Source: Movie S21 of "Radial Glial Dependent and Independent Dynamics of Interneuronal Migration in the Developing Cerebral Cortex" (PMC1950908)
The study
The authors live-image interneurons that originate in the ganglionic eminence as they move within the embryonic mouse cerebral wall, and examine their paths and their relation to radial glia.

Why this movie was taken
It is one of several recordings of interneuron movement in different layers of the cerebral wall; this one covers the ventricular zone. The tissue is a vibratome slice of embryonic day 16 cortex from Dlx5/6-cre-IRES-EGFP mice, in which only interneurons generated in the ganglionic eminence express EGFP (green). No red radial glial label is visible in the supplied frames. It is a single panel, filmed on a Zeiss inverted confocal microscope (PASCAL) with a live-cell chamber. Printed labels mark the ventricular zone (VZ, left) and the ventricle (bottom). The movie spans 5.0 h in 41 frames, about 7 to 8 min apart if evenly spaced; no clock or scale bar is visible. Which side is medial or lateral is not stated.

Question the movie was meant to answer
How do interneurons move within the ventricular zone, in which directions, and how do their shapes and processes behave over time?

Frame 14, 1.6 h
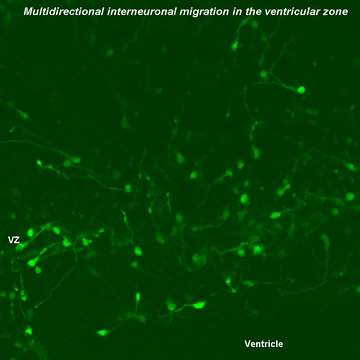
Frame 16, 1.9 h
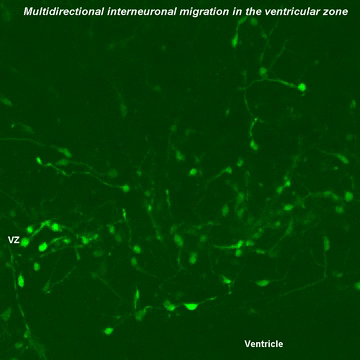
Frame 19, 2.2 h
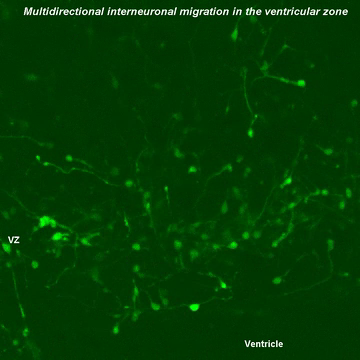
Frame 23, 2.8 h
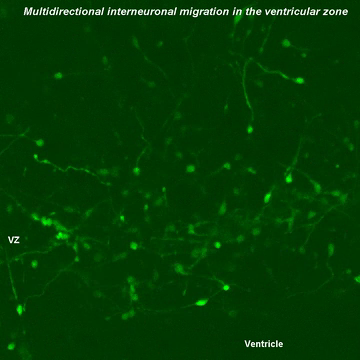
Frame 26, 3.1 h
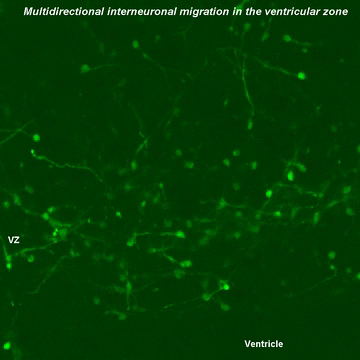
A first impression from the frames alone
A probing process withdraws after its tip meets a migrating soma, on two separate occasions. Frames: at about 1.5 h the tip of the slender process lies almost against a bright soma near the ventricle. Within the next few frames that soma moves outward and the process withdraws along its own line. The process regrows, and at 2.6-2.8 h its tip again comes to lie beside a bright soma. That soma leaves outward by 3.0-3.1 h and the process shortens again by 3.1 h. The notes report the two withdrawals as reversible probing but do not link both of them to encounters. Inference: this could be contact repulsion between interneurons, in which process collapse and soma departure are paired, and it would help disperse cells without a shared external cue. Alternatives are coincidence, or separation in depth so the cells never touch. There are only two events.

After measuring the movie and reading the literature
Neuron feeler meets neighbours, lingers, then pulls back
In one movie, a thin process from a migrating interneuron twice came up to a neighbouring cell that then left, but the process pulled back promptly in only one of the two cases and similar pull-backs happen with no cell body nearby, so repulsion between the cells is not shown.

Two needed tests cannot be run: whether the cells touch in depth, and whether contact causes anything. A third, whether retractions follow contacts more often than chance, showed no association but rests on few contacts.

A slender process from the cluster near the VZ label grows toward the ventricle, reaches a bright soma, shortens, regrows, reaches a second soma and shortens again. The frames are sound and drift was corrected. Both somata left (2 of 2), but the process withdrew promptly in only 1 of 2.

At the first encounter the tip leapt 21 px and stopped 8.4 px from soma A at frame 13. The process then shortened from 60 to 39 px by frame 16. A had been drifting toward the ventricle and reversed in the very interval in which the tip arrived; this fits repulsion, though A already had an outward leading process. A dim soma passed within 5-8 px of the tip during the retraction, so the partner is ambiguous.

At the second encounter the tip lay 3-7 px from soma B for three frames while the process lengthened from 65 to 73 px and bent down beside it. B then jumped 23.5 px along a leading process that predated the encounter. The shortening seen at 3.1 h is largely dimming: a terminal dot remains at 64-69 px until frame 28. Clear withdrawal comes about half an hour after B left.

Retractions of 16-20 px also occur with no detected soma within 27 px here or 55 px in S22. Over 43 hand-tracked intervals, large retractions followed 0 of 4 bright-soma contacts and 10 of 39 non-contacts; counting every possible contact, 3/8 versus 7/35, p=0.36. Against my reading, only 6.7% of 786 linked soma steps were 8 px or more, so two departures after two approaches is not obviously chance, although these events were picked because the cells left. One later process withdrew after meeting another neuron's process, having just advanced past a labelled bulb.

The best reading is ordinary probing in a lane interneurons use to leave. The source paper reports surface scanning and process sprouting, and counts contact responses to radial glia only. Repeated extension and retraction is described in PMC7642122, and contact repulsion of interneurons by oligodendrocyte precursors in PMC9339236. My searches found no open report of interneuron-interneuron repulsion; two encounters of one process do not establish it.

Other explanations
1. Contact repulsion between interneurons (about 15%). For: at the first encounter A reverses as the tip arrives, both separate within two frames, and D passes during retraction; at frame 39 another process lies almost against a second neuron's process and then retracts 22 and 16 px; large soma jumps are uncommon. Against: the tip keeps growing beside B for three frames; the late tip advances 9.1 and 5.8 px past a labelled bulb at frames 37-39; no association in the contact table.

2. Transient adhesion or following, with retraction after the partner leaves (about 10%). For: the distal process bends down beside B at frames 22-23 and tracks B's position to frame 24, and a thin thread with a terminal dot remains. Against: one event; the dots at frames 25-26 may be B's trailing end; tension not measured.

3. Contact with unlabelled radial glia or the ventricular surface (about 10%, not testable here). For: the paper reports turning back, attaching or passing after radial glial contact (Figure 3). Against: no red label in this movie.

4. Focus or depth change. Likely explains much of the sudden shortening at frame 26, not the frame 13-16 retraction, where the tip moves about 20 px.

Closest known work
PMC1950908 (source, opened): same movie, same probing; contact responses counted are to radial glia.
PMC7642122 (opened, passages; nearest for the behaviour): migrating cortical interneurons repeatedly extend and retract leading-process branches; culture, not ventricular zone, no contact analysis in the passages read.
PMC9339236 (opened, passages; nearest for the mechanism): first-wave oligodendrocyte precursors repel interneurons by direct contact, with leading-process retraction and polarity change. Same response type, different partner. The original Science 2022 paper was not opened.
PMC10538647 (opened, passages): review listing that mechanism; no interneuron-interneuron repulsion in the passages found.
PMC9150848 (opened, passage): contact repulsion proposed for Cajal-Retzius cells (Villar-Cervino 2013), not seen in its own data. PMC3569744 was not available.
Left as new: only the details of two encounters, notably lingering beside soma B, n=1.

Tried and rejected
Drift, splices and repeated frames as the cause: rejected. A sharp second withdrawal at 3.1 h: rejected, a terminal dot persists at nearly full length through frame 28. My first view that A was already moving outward before the tip arrived: corrected; only its outward process was there earlier, and its reversal falls in the same interval as tip arrival. Contact as predictor of retraction: no association in 43 intervals, too few contacts to prove absence. The time-shift control is one-sided because the lane empties. Base rate of soma jumps runs somewhat against pure coincidence but carries linking errors and post hoc selection. Frame-39 encounter as a third supporting case: suggestive, but the same tip advanced past a labelled bulb. S20 too crowded.

